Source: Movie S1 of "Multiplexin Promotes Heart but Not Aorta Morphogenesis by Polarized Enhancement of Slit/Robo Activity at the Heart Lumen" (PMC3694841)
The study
The authors study Multiplexin (Mp), the Drosophila orthologue of Collagen XV/XVIII, and its relation to Slit/Robo signalling in shaping the heart tube. Most of the work is on embryos; this movie belongs to a final part on heart function in adult flies.

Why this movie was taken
It is the wild-type control for a companion movie of an mp homozygous mutant. A 1-2 week old adult female was dissected and the beating heart filmed by light microscopy with a high-speed EM-CCD camera. The exact control strain is not given for this movie. The image is greyscale with no fluorescent marker. It is one view, a horizontal strip between black bands; the "iSkysoft" logo is a software watermark. The caption says the movie represents 30 seconds; the original frame rate is not stated, and the file has only 213 frames. No clock, scale bar or structure labels are present. In such films the authors measure heart diameter at diastole and systole.

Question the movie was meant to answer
How do the heart walls move over time in a wild-type adult fly?

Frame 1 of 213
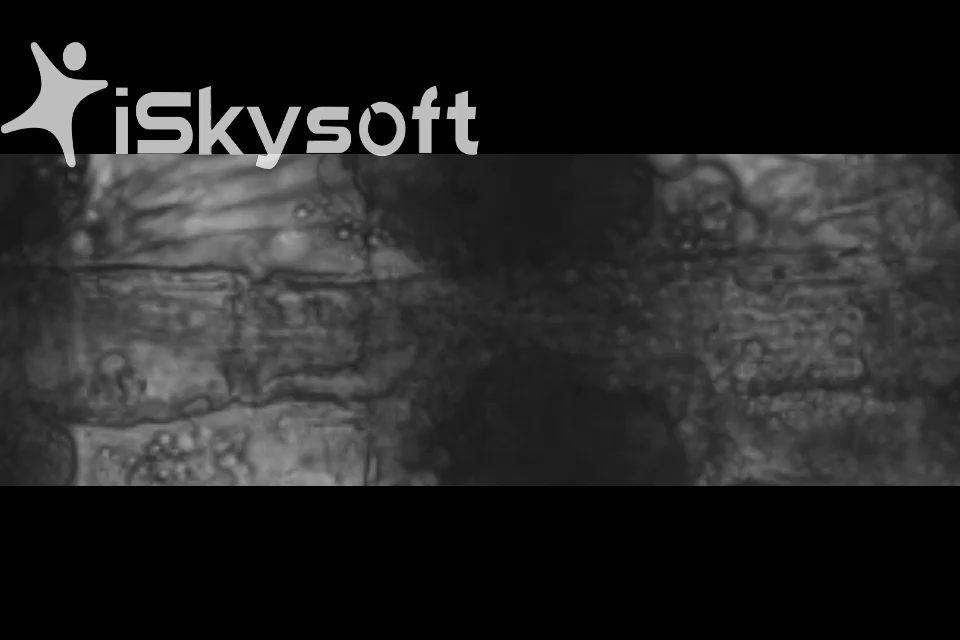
This is the adult fly's heart, a muscular tube under the dorsal abdominal wall that pumps hemolymph in an open circulation. Its wall is a single layer of paired cardiomyocytes, one row per side, enclosing the lumen. From other work, their mostly circumferential myofibrils narrow the tube at systole. At diastole they relax and the tube widens, helped by the elastic pull of alary muscles and matrix, and hemolymph enters through valved ostia. The beat is myogenic, so it persists after dissection (PMC5459509). Multiplexin is a basement-membrane collagen, and this wild-type heart sets the normal wall excursion and rhythm against which the mutant can be compared.

Here the heart is most likely contracted, near the end of systole: the two lateral walls run as thick, dark, sharply outlined, roughly parallel edges, as expected of shortened cells, though one frame alone cannot prove the phase. Both walls carry a short notch at the same level, where a faint band crosses the tube, probably a closed ostial pair. The oblique fibres beside the heart are probably alary or body-wall muscle, and the rounded, droplet-filled cells probably fat body or pericardial cells. Dark areas, likely pigmented cuticle, hide the middle stretch, so wall motion will be best read in the clear segment with the notches.

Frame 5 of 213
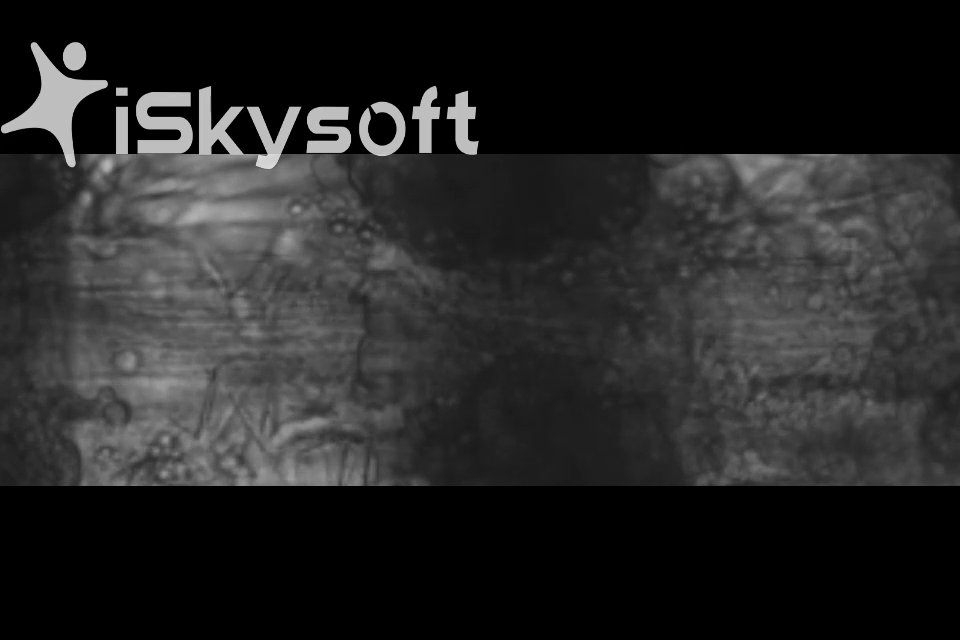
The heart is relaxing from systole into diastole. The segment on the outer side of the ostial pair, away from the pigmented stretch, widens first: its walls bulge outward and its edge spreads over tissue that lay outside the tube. The wall between the ostia and the pigmented stretch follows about a frame later. Widening is fast at first and then slows; by the end the outer segment is almost fully relaxed while the inner wall is still creeping outward. One wall of this inner segment has by then moved out by roughly 40% of the systolic tube width.

At the ostia, the two notches deepen into inward-pointing V-shaped clefts as the flanking walls expand away from them. This fits ostial lips folding into the lumen, the arrangement that in other work lets hemolymph enter during diastole (PMC11925464); flow itself is not visible. Released active tension, with elastic recoil of alary fibres and matrix, probably drives the widening. Fine longitudinal striations, likely the ventral longitudinal muscle that underlies the adult heart (PMC10744189), now run across the tube. The expanded walls lose their crisp outlines, so full diastolic diameter is hard to judge.

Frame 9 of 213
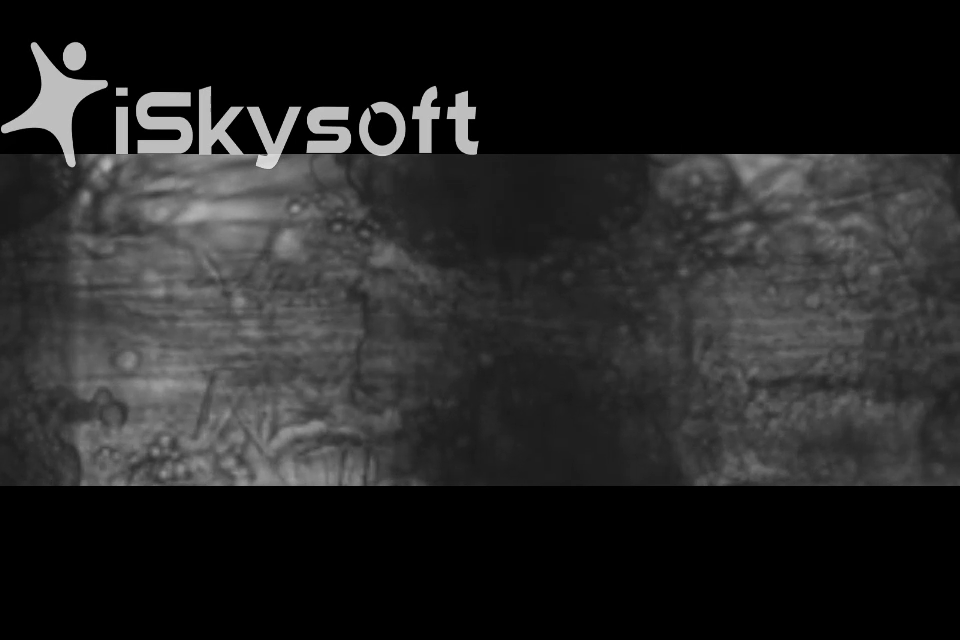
The heart stays relaxed in a pause between beats, with no contraction visible. The longitudinal fibres, likely the ventral muscle layer, keep their course and spacing, and the open ostial clefts keep their shape. The wall between the ostia and the pigmented stretch still eases outward by the last few percent of its excursion and then stops, which is the slow tail of filling after the fast widening seen earlier.

A resting tube fits cardiomyocytes between pacemaker discharges. In other work on fly hearts, cytosolic calcium falls after each beat and the myofibrils stay slack until the next depolarisation. The alary muscles and basement-membrane matrix probably hold the lumen open meanwhile, the mechanical setting in which Multiplexin might matter, though this control alone cannot show its role. If the file spans 30 seconds evenly, this stretch lasts about half a second.

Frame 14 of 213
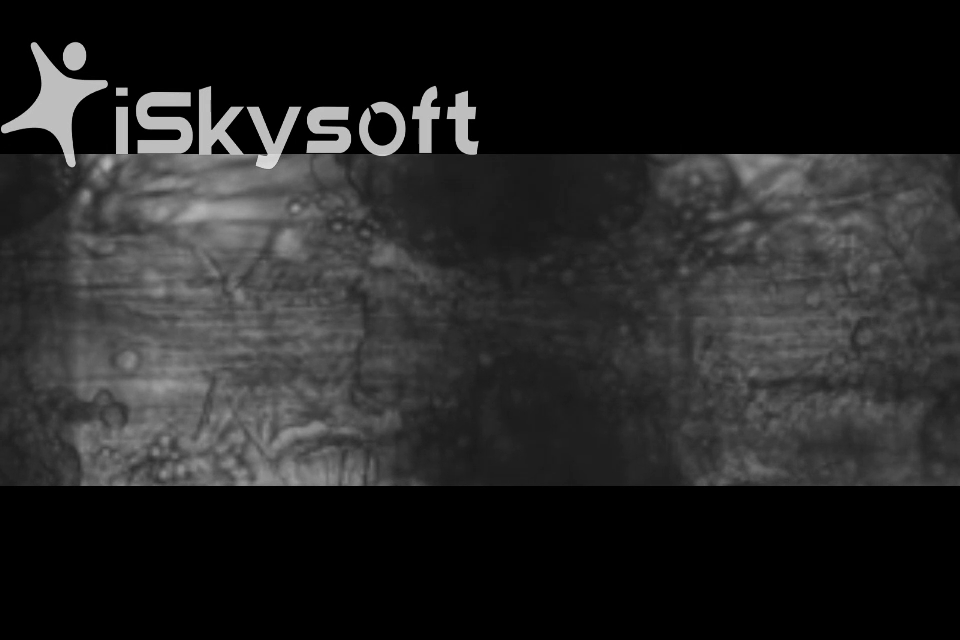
The heart stays in diastole: the longitudinal fibres hold their spacing, and no wave of wall narrowing crosses the tube. The cardiomyocytes are probably still between pacemaker discharges, with myofibrils slack and the alary fibres and matrix holding the wall open. If the file runs evenly over 30 seconds, the pause has now lasted more than a second.

Local movement continues in the segment beyond the pigmented stretch. There a rounded body with a dark, curved rim, faint since relaxation, sharpens and moves steadily along the tube axis toward the middle of the view, while the fibres beside it stay put. Since early diastole it has travelled nearly a fifth of the systolic tube width. It could be an internal valve cell, which in other work is rounded and seals the lumen in diastole (PMC11925464), or a hemocyte or fat-body cell carried by inflow; one diastole cannot separate these. The movement is slow and confined to this body, unlike the coordinated shortening expected of systole.

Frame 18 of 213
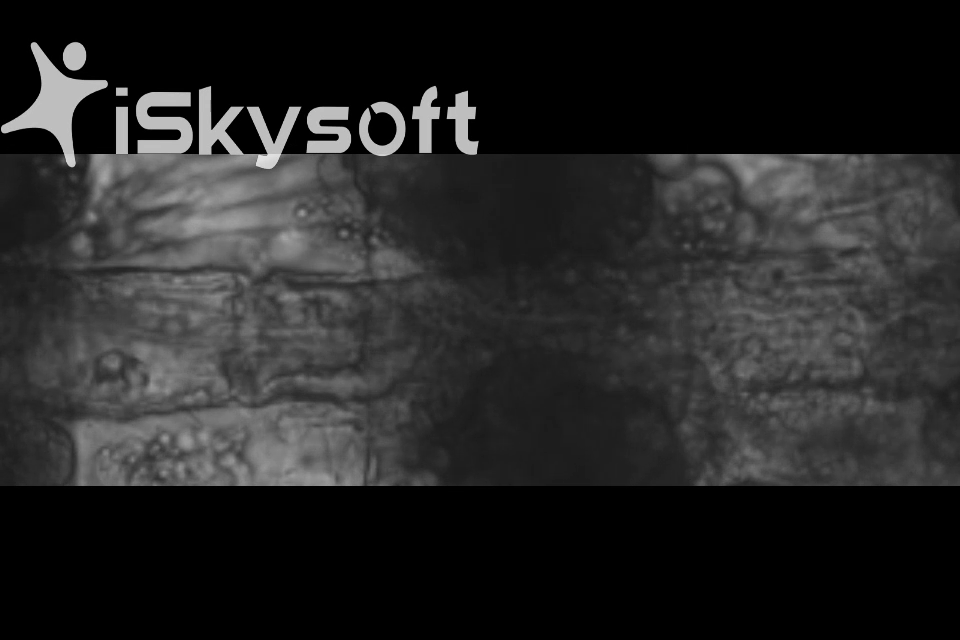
The heart enters systole: the cardiomyocytes shorten almost together and the tube narrows sharply on both sides over about two frames, then tightens slightly and holds. The walls regain thick, dark outlines, and a dark rounded cell beside one wall is drawn inward.

The outer side of the ostia starts first. As it begins to contract, the paired lips of each ostial cleft swing together from an open V toward a single slanted line. This looks like valve closure, probably as pressure rises, which would stop hemolymph leaking back out. Once contracted, the clefts remain only as short notches. The segment beyond the pigmented stretch is still wider when the clear segment has narrowed, and catches up about a frame later, consistent with excitation spreading along coupled cardiomyocytes toward that end. The rounded body there disappears as its segment narrows, which fits either a valve cell changing shape or a cell pushed away by ejection.

Underneath, a pacemaker depolarisation probably raised cytosolic calcium and engaged the circumferential myofibrils.

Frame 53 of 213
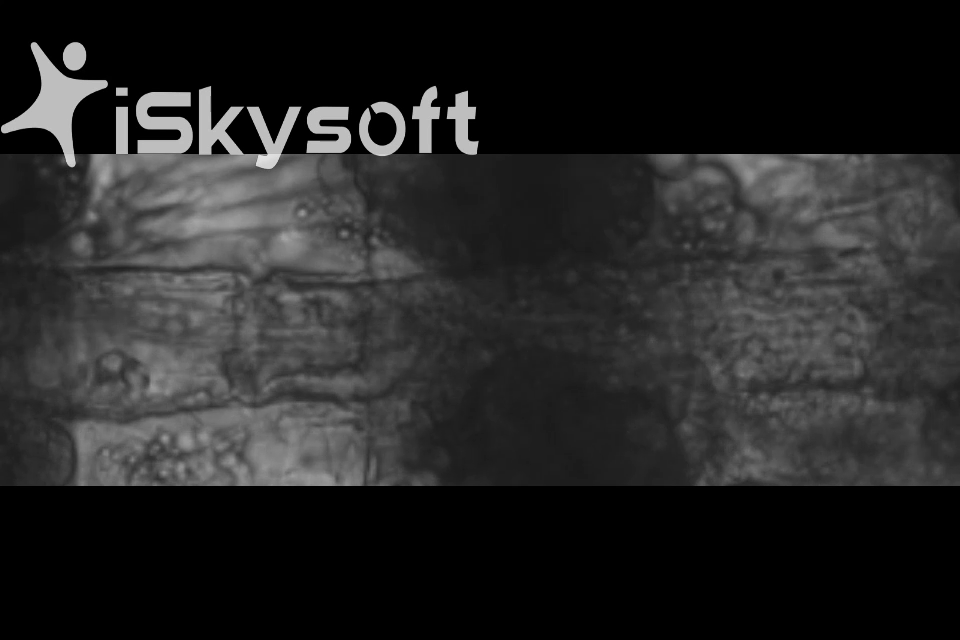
The heart is contracted again, with both walls and the shortened ostial notches back almost exactly where they were at frame 18. This repeatable end-systolic width suggests stable cardiomyocyte shortening against a stable elastic load from alary fibres and matrix, with no lasting change in tone.

In the beat between, systole lasts about five frames. Relaxation starts in the segment outside the ostia, while the wall between the ostia and the pigmented stretch is still narrow, yet one side of the far segment bulges just as early. Each contraction, by contrast, narrows the clear segment before the far end. Excitation therefore seems to travel through coupled cells toward the far end, but recovery does not simply follow it; local calcium removal or alary tension could set its order. The rounded body in the far segment reappears with each diastole and repeats its slow slide along the tube, so it is probably a tethered structure such as a valve cell.

The three contractions are unequally spaced, about 19 frames and then 15, and the difference lies in diastole, not systole. Denervated hearts of young flies usually beat at 1–3 Hz with systoles of 0.2–0.28 s (PMC5459509), whereas an even 30-second file would give systoles near 0.7 s. The time scale is therefore doubtful, and wall excursion is more reliable than rate.

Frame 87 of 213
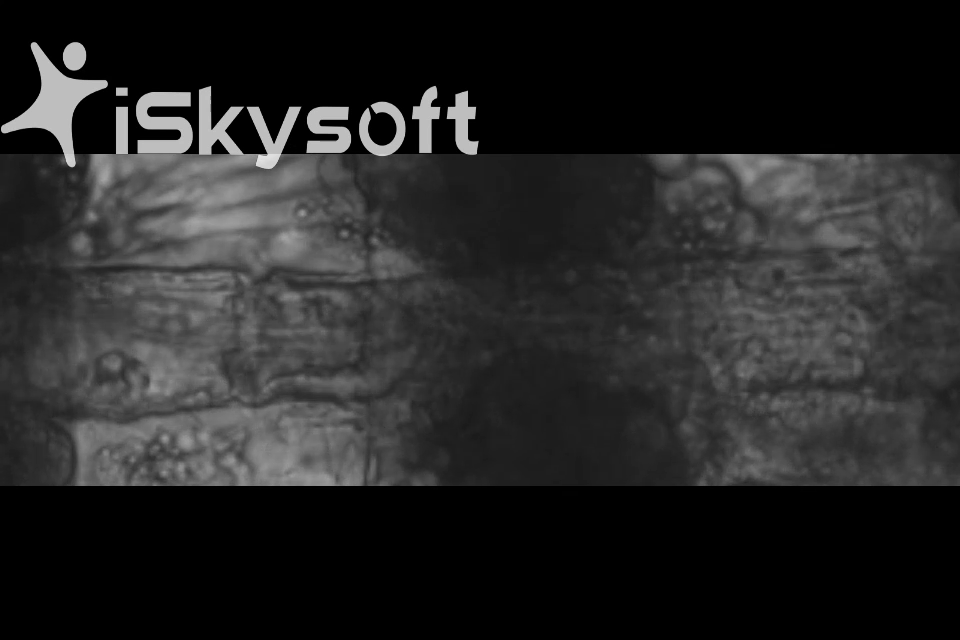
The heart contracts twice more to the same systolic width, with walls, ostial notches and the rounded cells near one wall matching their positions at frame 53. Because those cells return to the same place, they are probably tethered, not floating in hemolymph. The intervals again differ, about 19 frames and then 15, while each systole lasts about five. The pacemaker is therefore regular in contraction but not in timing, with the pause between beats alternating in length.

During the longer diastole a second movement appears that belongs to no heartbeat. In the segment beyond the pigmented stretch, the longitudinal fibres slide sideways by about a tenth of the systolic tube width over some ten frames and turn wavy and beaded, while the clear segment stays still. The ventral longitudinal muscle may be shortening on its own; it is thought to be modified skeletal muscle (PMC10744189). A pull from body-wall or alary muscle or the gut could also do it. The next contraction arrives with the fibres still displaced, and in the following diastole they have only partly straightened.

In each cycle, systole gives way first outside the ostia, most widening is done within about three frames, and the relaxed plateau keeps the ostial clefts open. The next contraction shuts the clefts within about two frames, before the far end has fully narrowed.

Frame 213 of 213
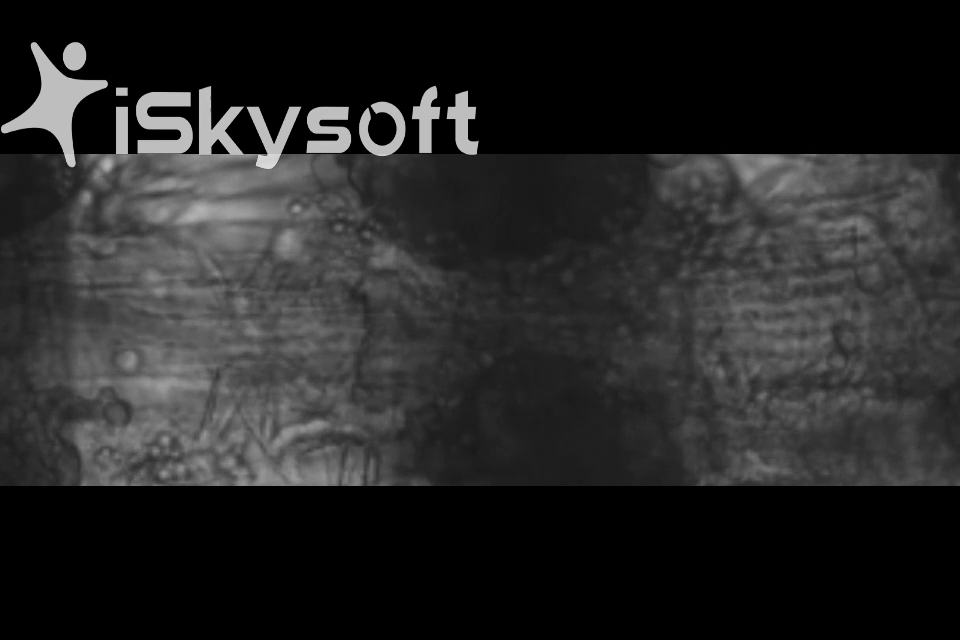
The heart ends the movie in diastole, after seven more contractions since frame 87. Their systolic width stays within a few percent and each systole lasts about five frames, but the intervals keep alternating, roughly 15–16 and 18–19 frames, almost wholly through the length of diastole. This fits other work in which diastolic intervals vary more than systolic ones (PMC5459509).

The last relaxation follows the familiar order: the segment outside the ostia and one side of the far end widen while the wall beside the pigmented stretch is still narrow, and that wall follows within about two frames. The ostial lips spread into deep, inward-pointing clefts, the shape expected for hemolymph entry. The far-end longitudinal fibres are again displaced and beaded, as between frames 58 and 69. This starts just before the final contraction, so the extra pull recurs, apparently independently of the beat.

A dark, rounded cell moves outward with the wall, while a paler body near it shifts mainly along the tube. Both repeat their paths, so both are probably anchored, but to tissue that moves differently.

Cardiomyocyte relaxation and elastic recoil thus still restore a wide lumen late in this control recording, the excursion to compare with the *mp* mutant.

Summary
The adult fly heart is a myogenic tube of paired cardiomyocytes. In each beat the cells shorten almost together and narrow the lumen over two to three frames, stay contracted so that systole lasts about five frames, then relax, probably helped by elastic recoil of alary fibres and matrix. Widening is fast at first, slows over several frames and ends in a plateau. The walls are contracted at frames 1, 18, 53 and 87 and wide at frames 9 and 213. There are 13 contractions, counting frame 1, about 17 frames apart on average, mostly alternating between about 15 and 18–19. An even 30-second file would make this 2.4 seconds per beat and 0.7 seconds per systole, much slower than the 1–3 Hz and 0.2–0.28 s reported for young denervated hearts (PMC5459509), so the stated duration probably does not give true time.

The probable ostial lips open into inward-pointing clefts during relaxation and close as systole begins. Hemolymph flow is not visible. Systolic wall position barely changes across the movie. Twice, the longitudinal fibres beyond the pigmented stretch slide sideways and bead, independently of the beat.

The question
The wild-type walls move inward abruptly, with the far end lagging by about one frame, stay contracted for a few frames, then move outward over a slower, curved course to a stable wide position. Systolic width varies by only a few percent between beats, and one wall of the clear segment moves by about 40% of the systolic tube width. Excursion is therefore large and repeatable, with no missed beats, fibrillation or progressive dilation, although timing alternates.

The movie answers the question clearly for the pattern of motion, but only partly for measurement. Diastolic edges blur, pigment hides the middle, and neither scale nor true frame rate is given. One control heart also cannot show what Multiplexin contributes; that needs the mutant and several animals.

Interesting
1. Intervals alternate through the length of diastole, while systole stays at five frames and systolic position is constant. This could reflect two competing pacemaker sites or alternating recovery of calcium or ion channels. Dropped frames are an unlikely cause, because they should sometimes shorten systole, and the companion mutant file, of the same length, beats at nearly even intervals of 27–29 frames. Original timestamped recordings, calcium imaging and intracellular recording would test the cause.

2. Wall regions contract in sequence toward the far end but relax in another order: the segment outside the ostia and one side of the far end lead, and the wall beside the pigmented stretch lags. Local calcium removal or alary tension could explain this. I am moderately confident of the order, less of the cause. Multi-site calcium imaging with wall tracking, and cutting single alary fibres, would separate them.

3. The far-end fibres' extra movement may be contraction of the ventral longitudinal muscle, or a pull from body-wall muscle or gut. I am confident of the movement, not of its source; calcium imaging in that muscle would test it.

4. A rounded body at the far end slides along the tube in nearly every diastole and vanishes at systole, which suggests a tethered valve cell more than a drifting one. A valve-cell marker would settle this.

